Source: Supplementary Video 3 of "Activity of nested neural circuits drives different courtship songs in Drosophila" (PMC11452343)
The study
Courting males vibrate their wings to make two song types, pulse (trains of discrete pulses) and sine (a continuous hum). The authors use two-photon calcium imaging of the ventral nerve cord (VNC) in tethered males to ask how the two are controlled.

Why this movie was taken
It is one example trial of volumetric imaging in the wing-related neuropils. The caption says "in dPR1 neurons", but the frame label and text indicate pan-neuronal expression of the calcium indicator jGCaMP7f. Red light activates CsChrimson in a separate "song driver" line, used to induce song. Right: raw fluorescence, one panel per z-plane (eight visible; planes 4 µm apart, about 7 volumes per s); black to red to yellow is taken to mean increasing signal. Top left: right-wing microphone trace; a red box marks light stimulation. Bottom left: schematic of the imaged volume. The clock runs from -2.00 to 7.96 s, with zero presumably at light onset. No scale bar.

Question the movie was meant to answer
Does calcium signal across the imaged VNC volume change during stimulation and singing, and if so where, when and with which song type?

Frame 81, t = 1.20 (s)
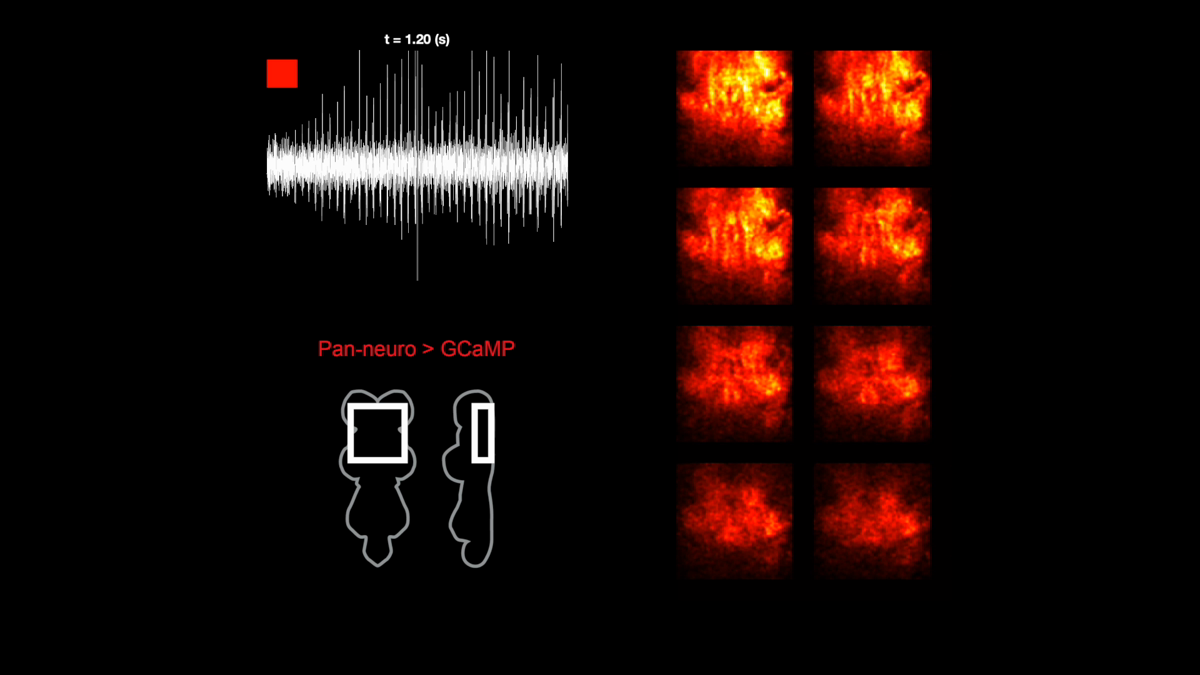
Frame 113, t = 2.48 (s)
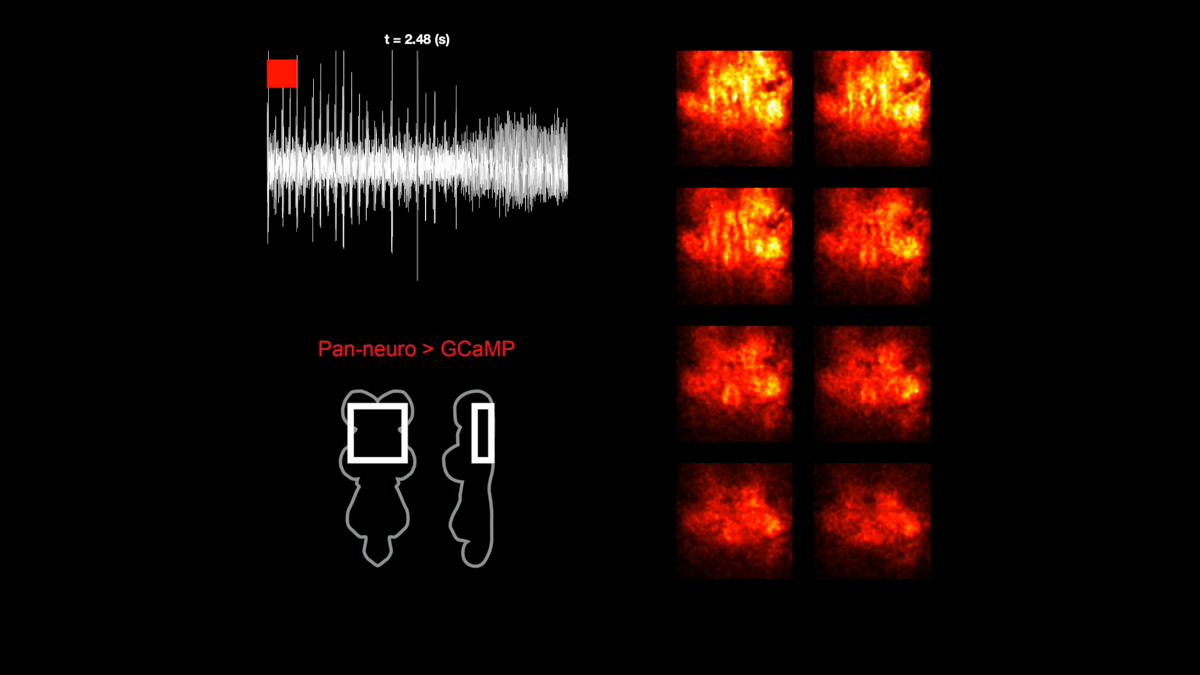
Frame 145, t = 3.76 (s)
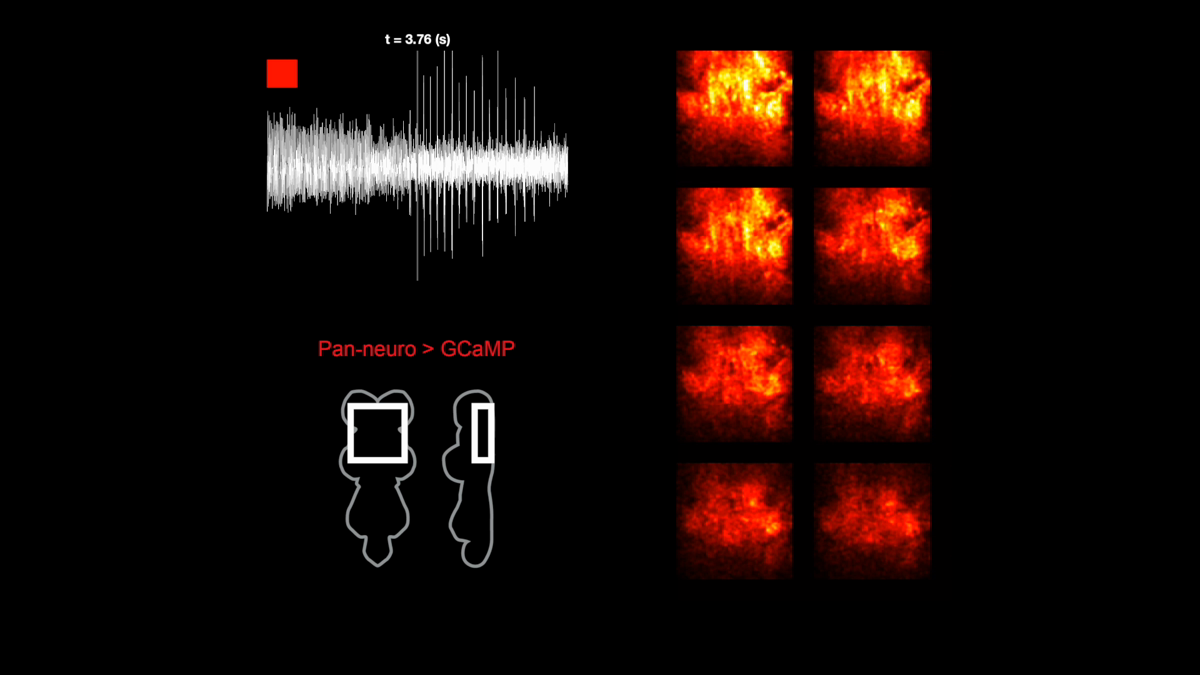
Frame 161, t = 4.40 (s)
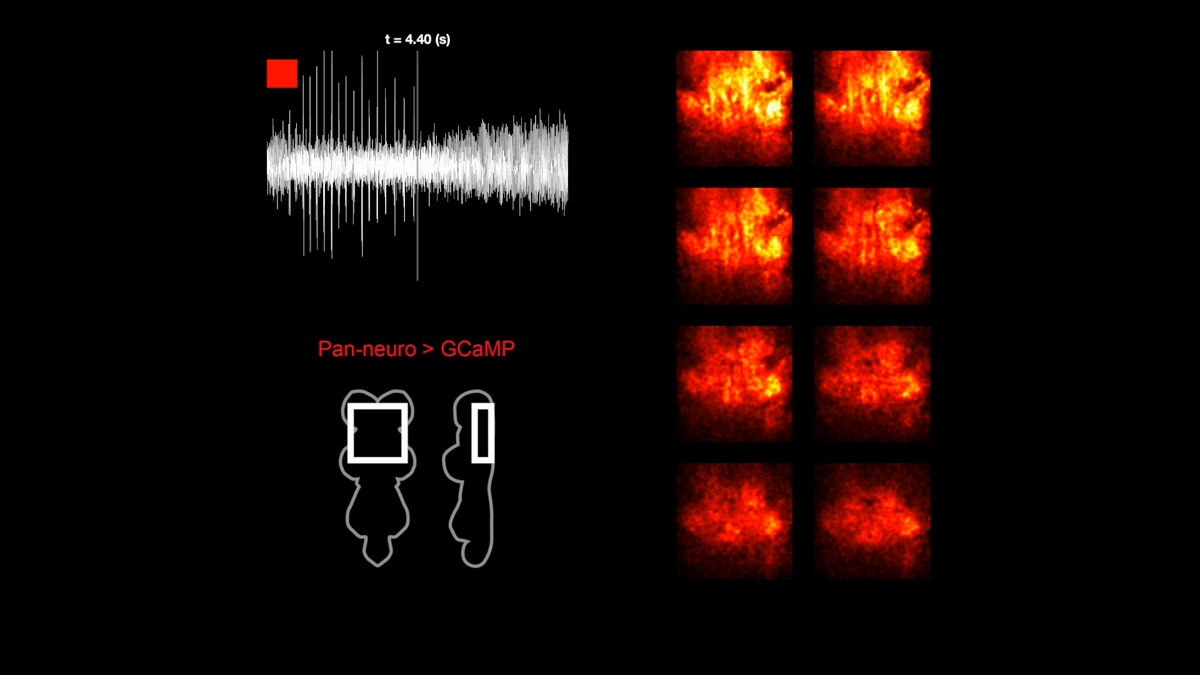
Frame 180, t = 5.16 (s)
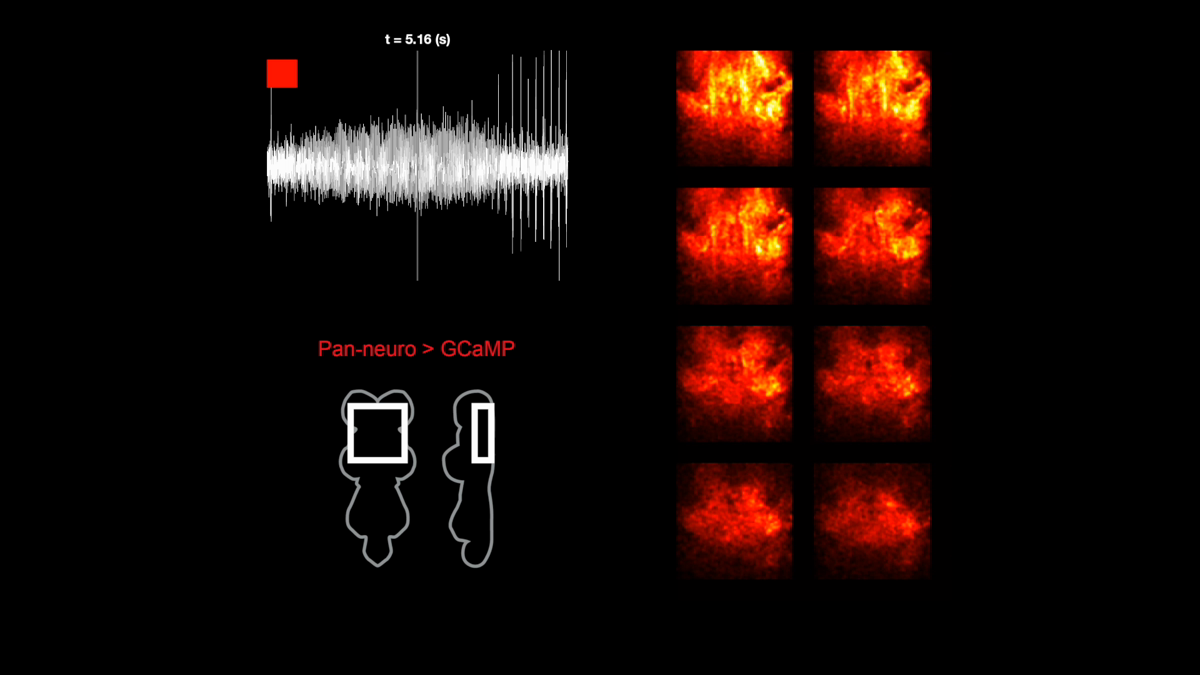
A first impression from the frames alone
Constant drive gives alternating song with a long first pulse bout and short later ones. Seen: pulse bouts last about 2.1 s, then about 0.6, 0.7 and, from the look-ahead trace, 0.5 s; sine bouts last about 0.95, 0.95 and 1.4 s. The light marker stays on throughout. Inference: the nerve cord generates a slow alternation, and something that favours pulse is depleted during the first bout and only partly recovers during sine. Other work supports mutual inhibition with rebound between the two circuits; the shortening adds a slow adaptation variable. With only three full cycles, chance is possible.

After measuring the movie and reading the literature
First pulse song long, later ones short
In all three separate trials filmed, a male fly made to sing by steady light opens with his longest run of pulse song and then sings shorter ones between hums; the paper already reports this early-pulse, later-hum trend.

First, what could not be tested: no movie separates fading pulse drive from growing sine drive, so the cause is open. The one available test of the first reader's recovery idea found no significant relation and had low power.

A courting male alternates pulse song and sine song. Here a tethered male is driven by steady red light, and the first reader noticed that the opening pulse bout is much longer than later ones. That is right. I stitched the scrolling microphone trace and detected pulses. Pulse bouts last 2.06, 0.66, 0.73 and 0.45 s; sine bouts 1.00, 1.17 and 1.43 s. The light marker stays on. The first pulse bout is longest in 3 of 3 independent movie trials: clearly here and in Video 1 (1.31 s, then 0.15-0.43 s), weakly in Video 2 (0.69 s, then at most 0.36-0.53 s). Under the strictest segmentation the first bouts of Videos 1 and 2 fragment and the difference nearly vanishes. Of five further example traces in figures, four agree and one, Fig. 6c, shows a tie. Shortening is one step, not progressive: later bouts in Video 1 do not shrink (rho +0.40), while sine lengthens (rho 0.95). Sine lengthening is seen in 2 of 3 movies, not in Video 2.

The interpretation is partly supported. Light is constant and song is not, so some slow variable is needed. Recovery during sine predicts a longer next pulse bout; in nine Video 1 pairs rho is 0.30, not significant. The likelier account is that sine drive builds: TN1A-2 calcium climbs for seconds while dPR1 rises at onset (ED Fig. 3a,h). Against it, pulse also declines when dPR1 alone is driven and in headless pIP10 flies, and another group recorded spike-frequency adaptation in pIP10. Adaptation, or opsin desensitisation, may contribute.

The claim that the nerve cord makes the alternation alone fits poorly: head removal abolishes driver-induced song, and the descending neuron pMP2, imaged in the brain, follows song type. The authors contrast their findings with the mutual-inhibition and rebound model.

The finding is in the source paper. The text says song alternates under constant-power light, pulse is most frequent right after onset and sine increases later, with time-varying input to TN1A-2 as a contributor. Fig. 4c appears to plot this very trial. What remains is bout length against bout number, a small refinement from chosen example trials; ten figures were not opened, so even that may be shown there.

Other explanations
1. First reader's model: something favouring pulse is depleted in bout 1 and partly recovers during sine (about 25%; untested in the way needed, which is varying the rest between stimuli). For: pulse declines under constant light when dPR1 is driven directly and in headless pIP10 flies; spike-frequency adaptation recorded in pIP10 by Roemschied et al.; Video 1 dPR1 peaks fall in the last two bouts. Against: recovery predicts longer sine, then longer pulse; this was not seen (Video 1 rho +0.30, p=0.43, n=9; main -0.5, n=3), but power is low. Video 1 dPR1 peaks stay near the first-bout level until about 7 s, though the display may saturate.
2. CsChrimson desensitisation or adaptation in the light-driven cells (10-15% as sole cause). For: dPR1 and TN1A-2 calcium decay when each is driven directly (ED Fig. 3n,o). Against: it does not by itself make TN1A-2 and sine build.
3. Delivered light varying (<3%): marker constant; paper states constant power. Actual light was not measured by me.
4. Alternation made wholly in the nerve cord by mutual inhibition and rebound: the paper argues against it; head removal abolishes song-driver song and pMP2 is song-type selective. Not excluded as a partial contributor.
5. Chance or misjudged bouts (<3%): one four-bout trial alone gives 1 in 4 by rank; the repeats and group data argue against it, though the trials are chosen examples.

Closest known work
Nearest: PMC11452343 (opened; the source), apparently with this very trial plotted in Fig. 4c. It reports early pulse and later sine as proportions over time, with TN1A-2 build-up as a contributor. All that is left as new is bout length by bout number, from three example trials.
PMC10600009 (opened; Roemschied et al. 2023): natural bouts mostly lead with pulse; pIP10 or pC2 stimulation gives pulse then rebound sine, modelled by mutual inhibition and rebound; spike-frequency adaptation recorded in pIP10 but not explicitly modelled. Same: pulse-leading sequences and the adaptation idea. Differs: in the passages read there is no first-versus-later bout comparison under continuous light.
PMC12407689 (opened; P1-driven waggling-to-song preprint): sequences from internal dynamics after 1 s stimuli; no pulse/sine bout series in the passages read.
PMC4749567 (not opened): P1 and a persistent internal state; background only.

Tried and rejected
Alternative gap rules (0.1, 0.15, 0.2 s) and a stricter threshold: the first bout stays longest in all three movies under a matched rule with the gap at 0.15 s or more; with the 0.1 s gap and the stricter threshold Video 1's first bout breaks into 0.44, 0.43 and 0.22 s pieces and is only just longest (later maximum 0.39 s), and Video 2's first piece ties with a later bout (0.36 s each). Depletion/recovery test (preceding sine against next pulse bout): no significant relation, low power. Progressive shortening of later pulse bouts: not found in Video 1. Inter-pulse interval: 37 ms early against 43 ms later in the main movie is one pixel, and Videos 1 and 2 go the other way; rejected. The first red-marker threshold failed and was redone. Pan-neuronal display intensity rises at light onset, before song, and stays up with small bumps near pulse; not used to decide between mechanisms.

